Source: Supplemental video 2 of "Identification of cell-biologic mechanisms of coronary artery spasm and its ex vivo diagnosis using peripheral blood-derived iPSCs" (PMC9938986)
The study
The authors make iPSCs from blood of patients with vasospastic angina (VSA) and of subjects with a negative spasm provocation test, turn them into vascular smooth muscle cells (VSMCs), and compare their contraction and calcium handling.

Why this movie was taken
It belongs to the 3D test, in which VSMCs are grown as free spheroids in low-attachment dishes. Left panel: Normal Control; right panel: Vasospastic Angina. Calcium is followed with the dye Fluo-4 (brighter when calcium rises) by confocal microscopy; the display is false-coloured, presumably blue for low and green to red for high signal (no colour key). The file looks like a recorded slide: a player bar lies under the left panel in the first frame and the right panel in the last, so the panels may play one after the other. The bar's 00:00.00 is not experiment time. Stimulus, frame interval and scale are not given for this movie.

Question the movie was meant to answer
How does the calcium signal behave over time and space in spheroids from each group, and do the groups differ?

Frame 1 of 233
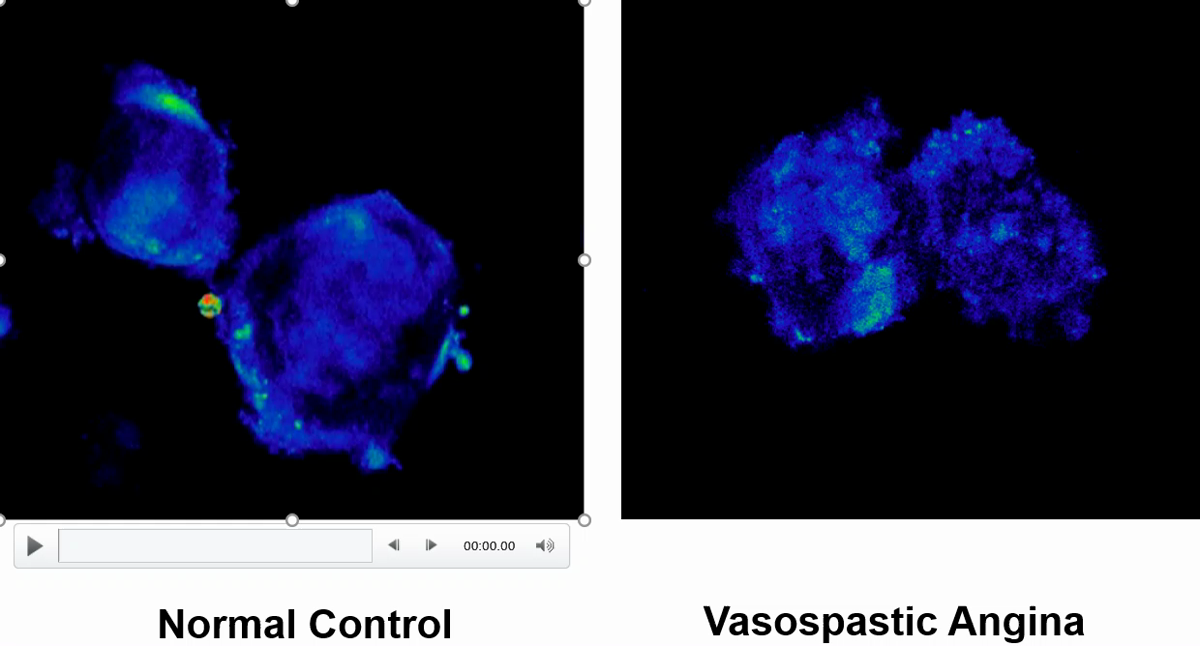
These spheroids are clusters of iPSC-derived vascular smooth muscle cells, held together by cell-cell adhesion without a dish surface to pull against. In smooth muscle generally, calcium enters through membrane channels or leaves the sarcoplasmic reticulum through IP3 and ryanodine receptors. It then binds calmodulin and activates myosin light chain kinase, so myosin pulls on actin and the cell shortens. Pumps and exchangers clear the calcium, and gap junctions can carry the signal between neighbours. Coronary spasm is excessive contraction of this kind, so the experiment asks whether patient cells raise calcium more strongly, longer or more widely than control cells.

Both groups now appear to be at rest, with mostly low Fluo-4 signal, although one frame cannot exclude slow activity. Calcium is not uniform: the control pair has brighter patches in the cells along its rims, and one of the two touching patient spheroids has a brighter group of cells near the contact. These cells may hold more calcium, or simply more dye, since Fluo-4 penetrates dense cores poorly. The intensely bright small body beside the larger control spheroid is probably a detached, calcium-overloaded or dying cell. Resting brightness alone cannot rank the groups, because dye loading and display scaling may differ.

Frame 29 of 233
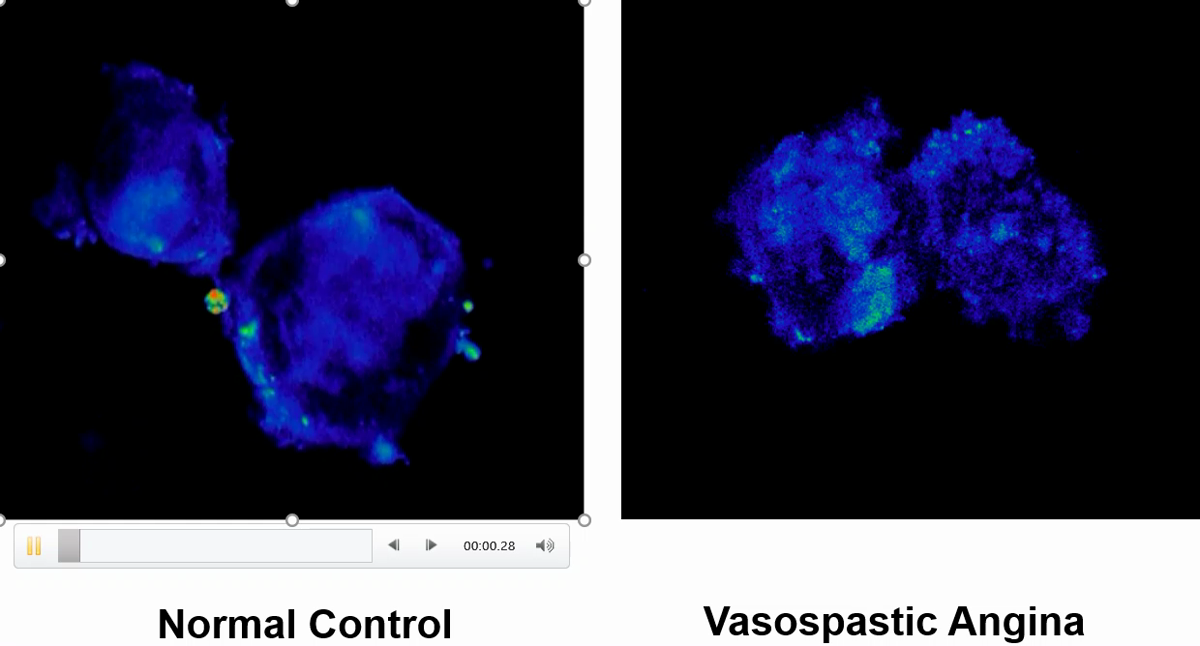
Two groups of control rim cells abruptly lose most of their Fluo-4 signal, and one of them partly lights again, while the rest of both spheroids stays low. The bright cap on the smaller spheroid and the thin bright strip on the far side of the larger one both go dark in one step as playback starts. A weaker band then returns in the cap, while the spheroids hardly move, and is gone by this frame. If this is calcium, the cap cells were ending one rise and making a smaller second one, with SERCA refilling the sarcoplasmic reticulum and membrane pumps and exchangers expelling the rest. The brief return without much movement favours that. However, faint loose bodies vanish in the first step and the larger spheroid shifts by about 3% of its width at the end, so cells leaving the focal plane remain possible. Bleaching fits poorly, because other rim cells and the overloaded body stay bright. No wave crosses the spheroids, and neither clearly contracts.

The patient image is unchanged down to its speckle, so it is probably a still awaiting playback; my earlier "at rest" for that group was premature.

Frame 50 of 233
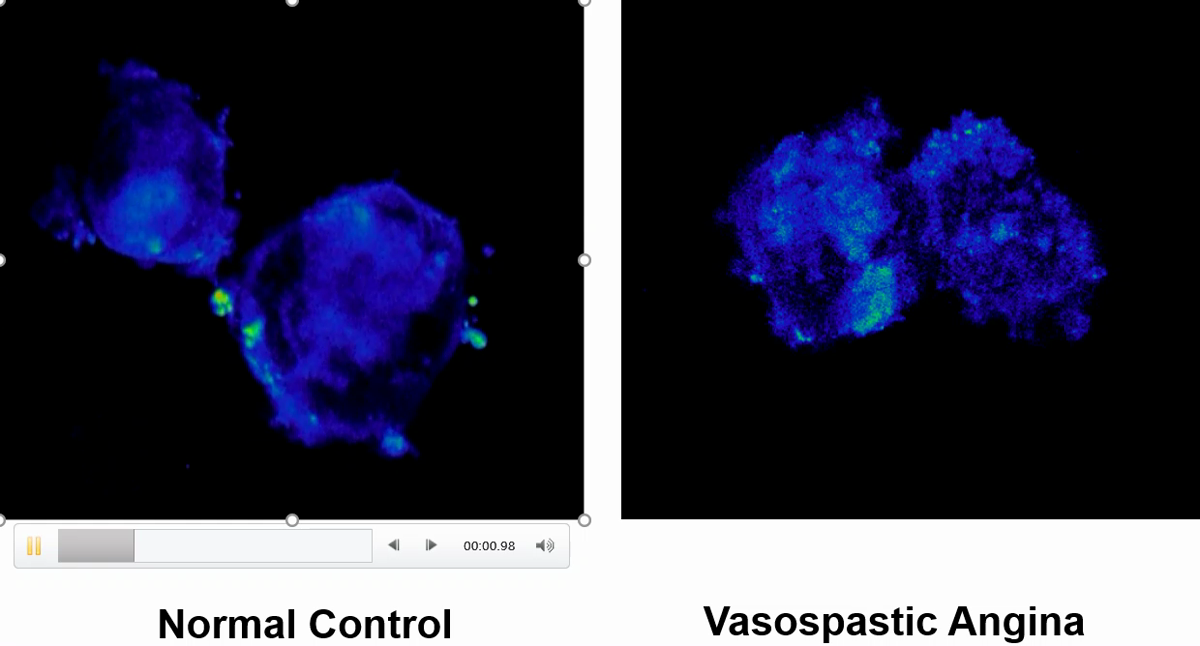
The control spheroids stay at low, steady calcium over this interval, with no transient or wave passing between cells. The bright strip of rim cells facing the smaller spheroid stays lit rather than pulsing, which suits sustained calcium or heavier dye loading better than repeated store release and refilling. The cap and far-side strip that went dark earlier do not light up again, so there is no regular oscillation there.

The larger spheroid shifts back and forth by up to about 4% of its width, but its opposite edges and attached small bodies move the same way, so it is rocking as a unit rather than shortening through actomyosin contraction. A free spheroid can do this easily. Because the rocking does not bring the dark rim groups back, focus alone does not readily explain their earlier loss.

The overloaded body beside it loses its hottest Fluo-4 signal late in the interval. It may be leaking dye or moving out of focus, since its peak also fluctuated earlier. The patient image remains frozen, so the groups cannot yet be compared.

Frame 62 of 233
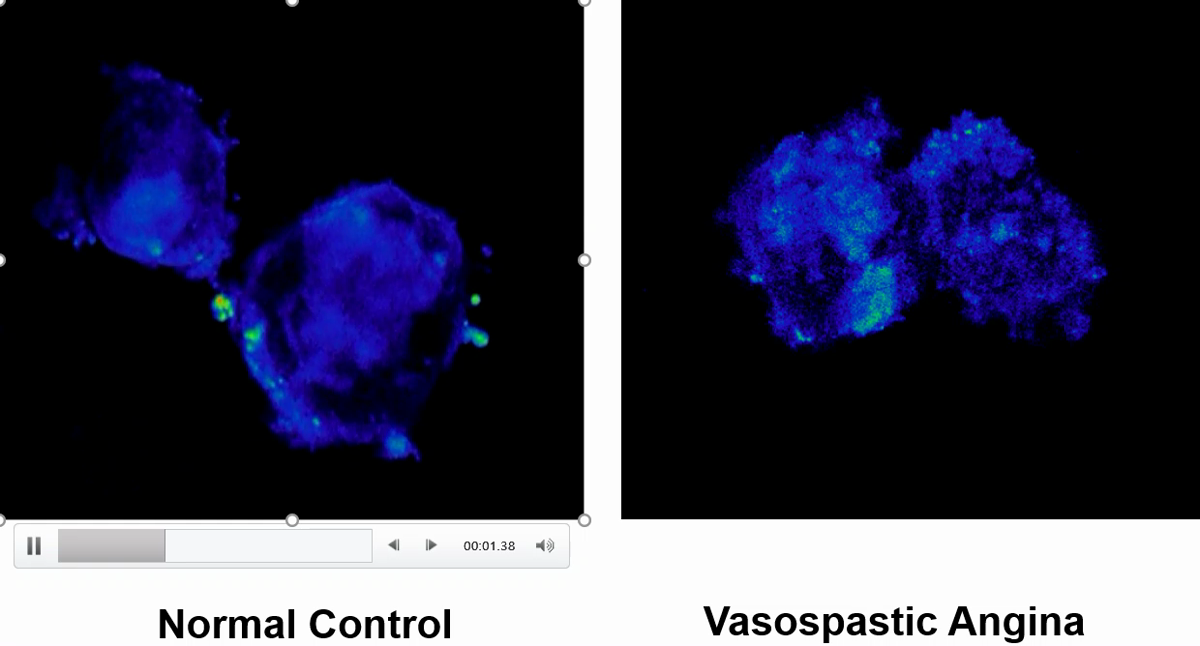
A few rim cells on the far side of the larger control spheroid briefly raise their Fluo-4 signal while the rest of both spheroids stays low and steady. A thin strip beside the attached bright bodies is dark at first, lights up in mid-interval and is mostly dim again by the end. It lies where the far-side strip went dark earlier, so this site can light up again. If this is calcium, the cells probably opened store or membrane channels and then cleared the rise by pumping. The attached bodies right beside the strip keep their signal, and the spheroid moves by only about 1% of its width as the strip lights. The strip was also bright at the start, when the spheroid sat well away from its present position. A local calcium rise therefore explains it better than a rim edge passing through focus, though so thin an edge keeps the second reading open. The rise does not spread to neighbours, so any gap-junction coupling here does not carry it.

The spheroid does not visibly shorten. The overloaded body regains its hottest signal, which argues against lasting dye leakage. The patient image is still frozen.

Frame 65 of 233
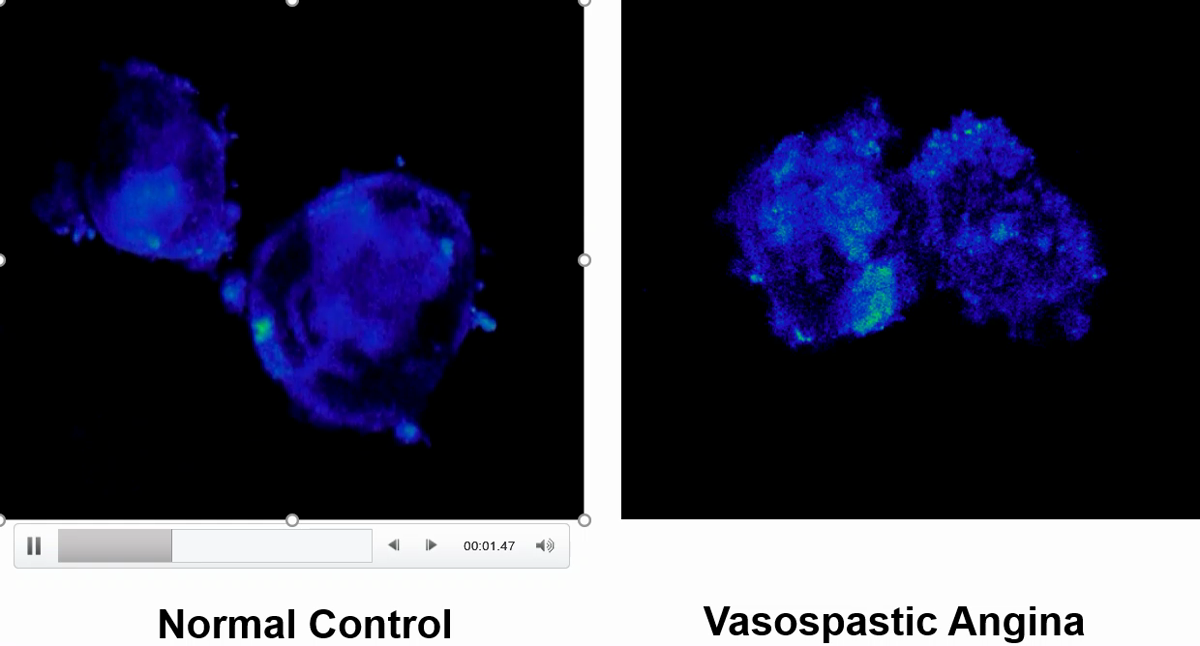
Both control spheroids are displaced abruptly the same way, the larger one more than twice as far as the smaller, which opens the gap between them. The larger spheroid's opposite edges and attached bodies shift together and its width is preserved, so it was probably moved as a whole, not shortened by actomyosin. Fluid movement, with loose tethering, could do this.

Fluo-4 signal falls at the same time in the overloaded body, in the bright bodies on the far side and along much of the rim strip, while one rim cell stays bright and the core barely changes. Pumps and exchangers could lower calcium, but such separate cells dimming together with the jump fits a changed optical section better. A ragged fringe of the lower rim also disappears and an inner curved band becomes clearer, as a new plane would show. This shows how easily movement mimics calcium changes here, so rises that coincide with a jump cannot be trusted as transients.

The overloaded body travels with the spheroid, so my "detached" was probably wrong; it seems loosely attached. The patient image remains frozen.

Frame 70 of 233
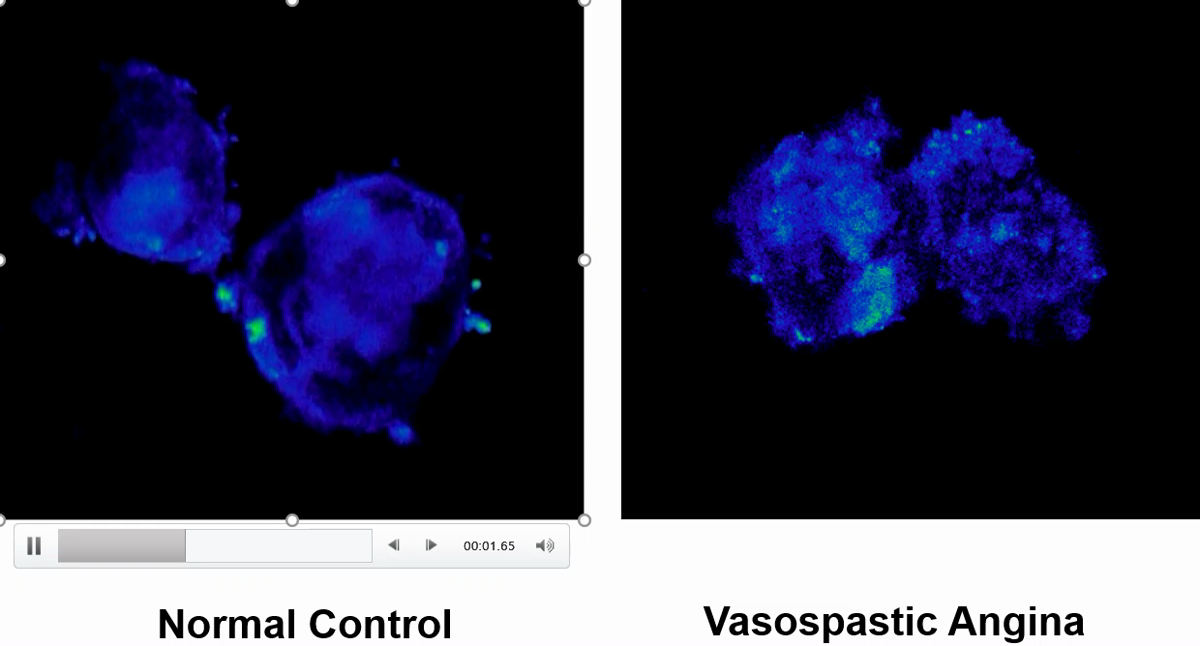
The larger control spheroid moves back toward its neighbour in one step and then holds still, while a few peripheral bodies regain Fluo-4 signal. Both edges, the bright rim cell and the body at the lower rim shift the same way by similar amounts, so the spheroid is again being displaced as a whole, probably rocking on a loose tether or in moving fluid, rather than shortening by actomyosin.

The overloaded body and the far-side bodies brighten in that same step, including one that was faint before. The lower-rim body and an inner far-side patch dim slightly instead, and the core barely changes. Store release or channel opening could raise calcium in individual cells, but separated bodies changing together with the movement, in opposite directions, fits a shifted optical section better. The overloaded body's recovery again argues against lasting dye loss.

No signal spreads from these bodies into the spheroid. The patient image remains frozen.

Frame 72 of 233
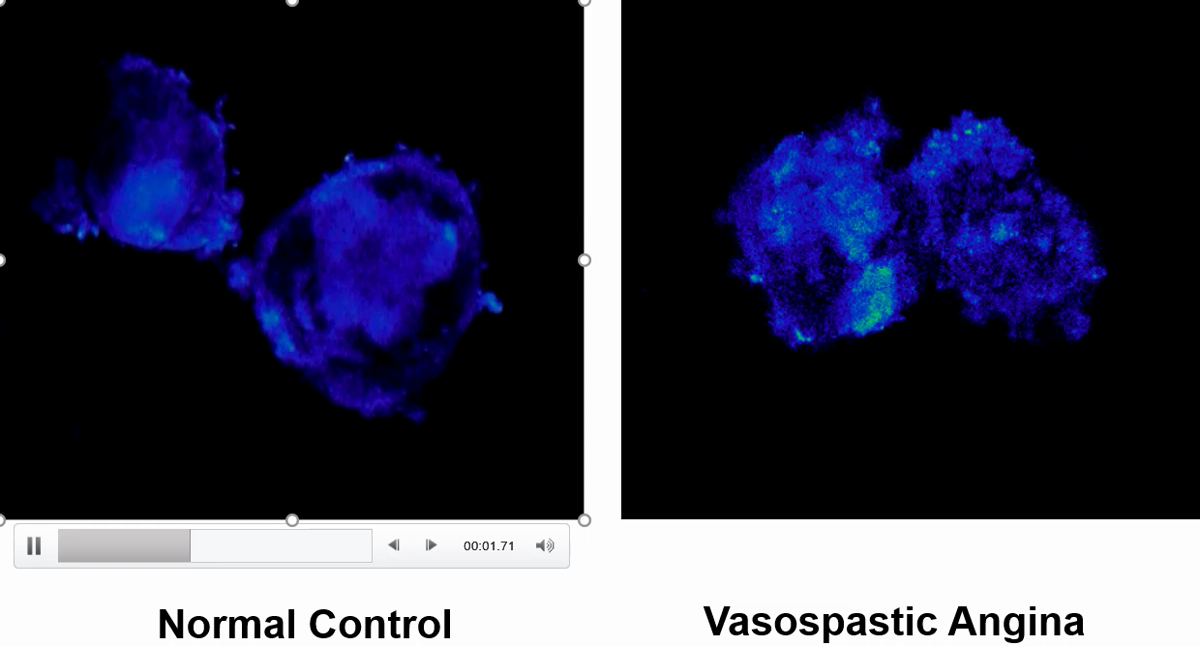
The larger control spheroid jumps away from its neighbour again, and the smaller one again shifts the same way by about half as much. Fluid movement could push both, though the interval is too short, and its real duration too uncertain, to identify the cause. The larger spheroid keeps its width and is no shorter, so its smooth muscle cells show no net contraction.

Fluo-4 signal drops together in the overloaded body, the far-side bodies and the lower-rim body, while a small separate body on the far side disappears. The rim cell that stayed bright through the earlier jump now dims too. Calcium could be cleared from each cell, but repeated dimming of unconnected bodies with movement points more strongly to a changed optical section. Fine projections appearing along the upper rim and reshaped dark gaps around the core support this. Those gaps may be spaces or poorly loaded cells.

The core stays low, and no wave crosses it. The patient image remains frozen.

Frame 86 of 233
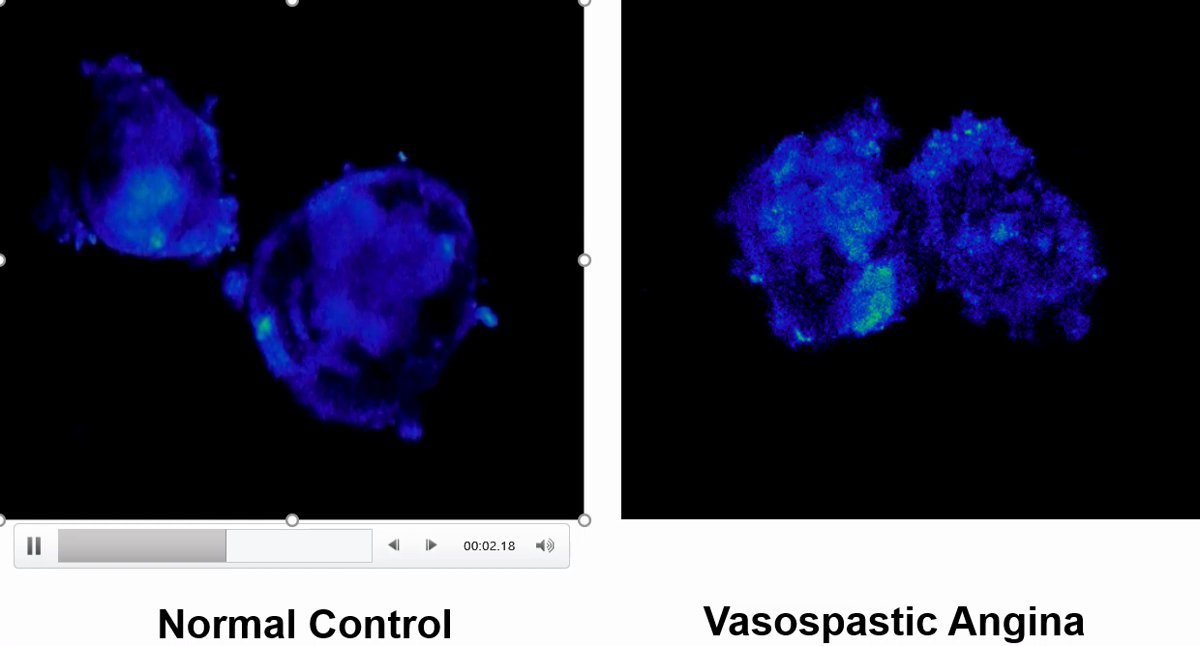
One small patch, probably a single cell, in the upper rim of the larger control spheroid briefly raises its Fluo-4 signal sharply, then returns to the level of its surroundings. The spheroid holds still throughout, so this is the best candidate so far for a true calcium transient. The cell may have released calcium from its sarcoplasmic reticulum or opened membrane channels, then cleared it by pumping. Adjacent cells do not follow and the rim does not pull in, so it shows no gap-junction spread or visible contraction. A loose bright body crossing the focal plane remains possible.

The core of the smaller spheroid and a spot at its lower edge brighten more gradually. Its outline also reshapes slightly, so a modest calcium rise and a new optical section cannot be separated. The larger spheroid then shifts back toward its neighbour as a unit, and a cell in the facing rim brightens in the same step, again favouring a focal change there. The patient image remains frozen.

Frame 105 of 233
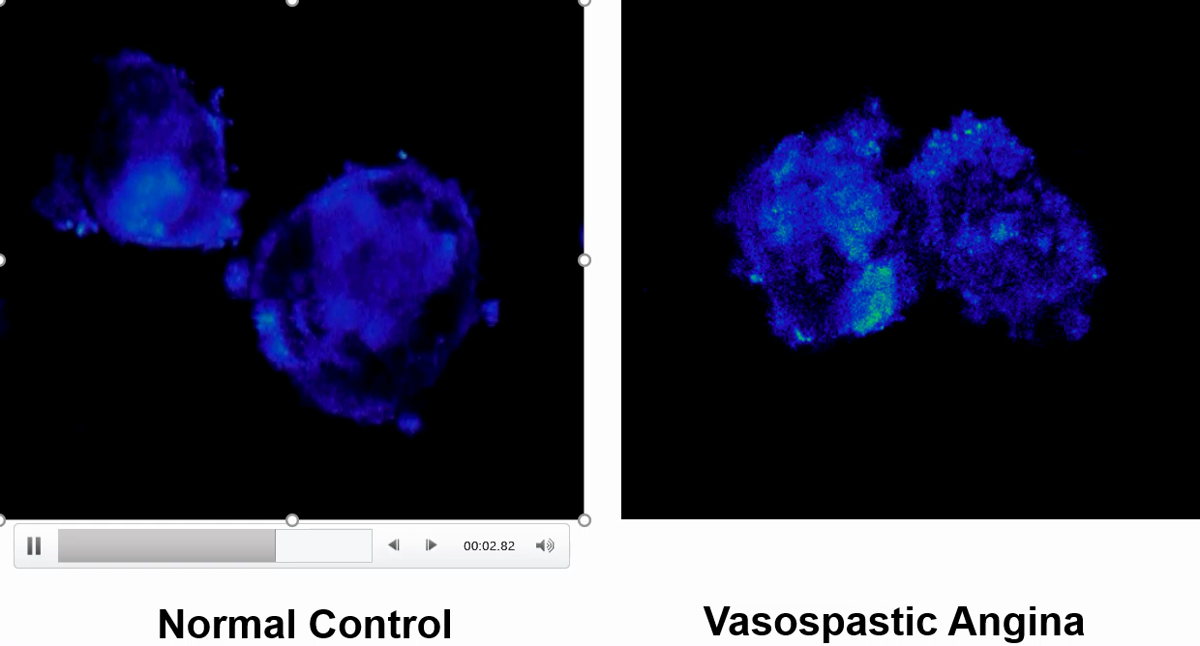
The control spheroids hold a nearly steady calcium level for most of this interval, with no pulse or wave, then both are displaced in the same direction near the end. The bright rim cell of the larger spheroid keeps its Fluo-4 signal until then and loses much of it in that one step, so a changed optical section explains its dimming better than clearance by SERCA and membrane pumps. The facing rim also looks broken and offset at that moment, as if the spheroid moved while it was being scanned.

The small bright spot in the smaller spheroid's lower edge behaves differently: it dims gradually through the second half of the interval, before as well as during the last displacement. Slow calcium clearance could do this, but that spheroid also creeps by small steps, so gradual loss of focus is possible.

The smaller spheroid's core stays bright throughout and survives the jump, so its earlier brightening was not a brief transient; sustained calcium, or simply a better-loaded region in focus, remains possible. The larger spheroid keeps its width, showing no contraction. The patient image remains frozen.

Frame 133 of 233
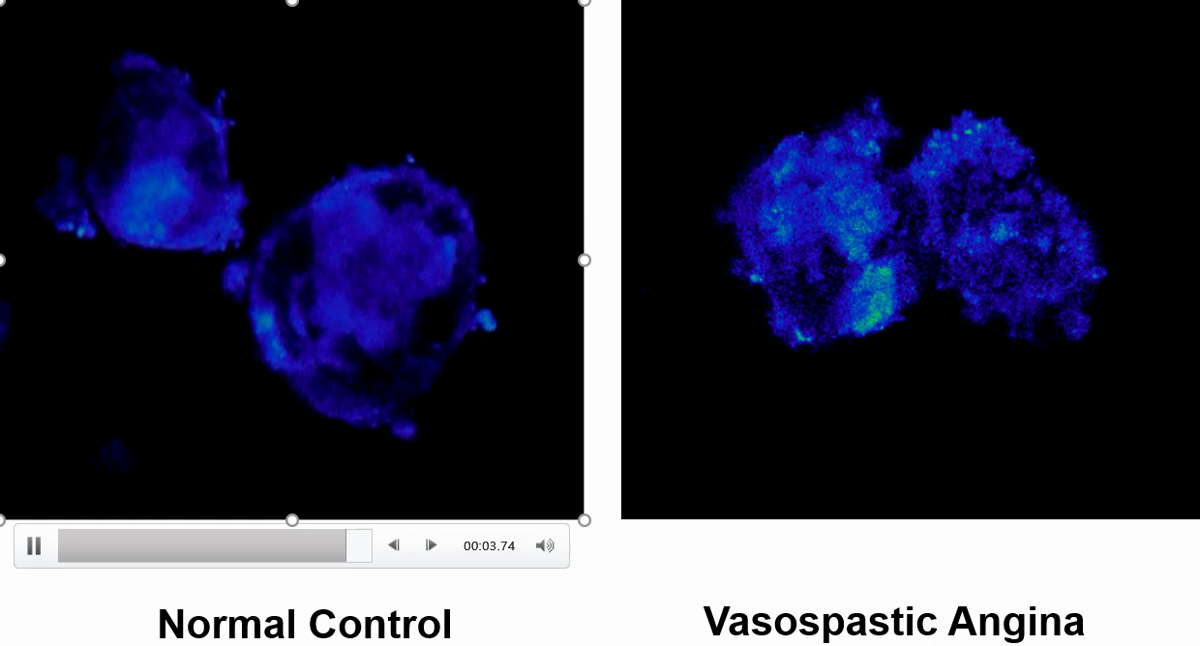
A small patch of lower-rim cells, perhaps a single elongated one, fires the clearest calcium transient so far in the larger control spheroid. The patch is dim through most of the interval, then its Fluo-4 signal rises sharply and falls to near its surroundings by the end. The spheroid barely moves as the signal rises and the adjacent rim stays dim, so a change of optical section explains this poorly. Sarcoplasmic reticulum release, channel entry, or both could produce the rise, with SERCA and membrane pumps ending it; the dye cannot tell these sources apart.

With the earlier upper-rim flash, this suggests sporadic, unsynchronised activity in individual control cells. Neighbours do not follow and the rim does not visibly pull in, so the transient neither spreads nor causes detectable shortening.

A far-side attached body also brightens and stays bright as the spheroid shifts slightly, so calcium and focus remain inseparable there. The smaller spheroid stays steady, and the patient image remains frozen.

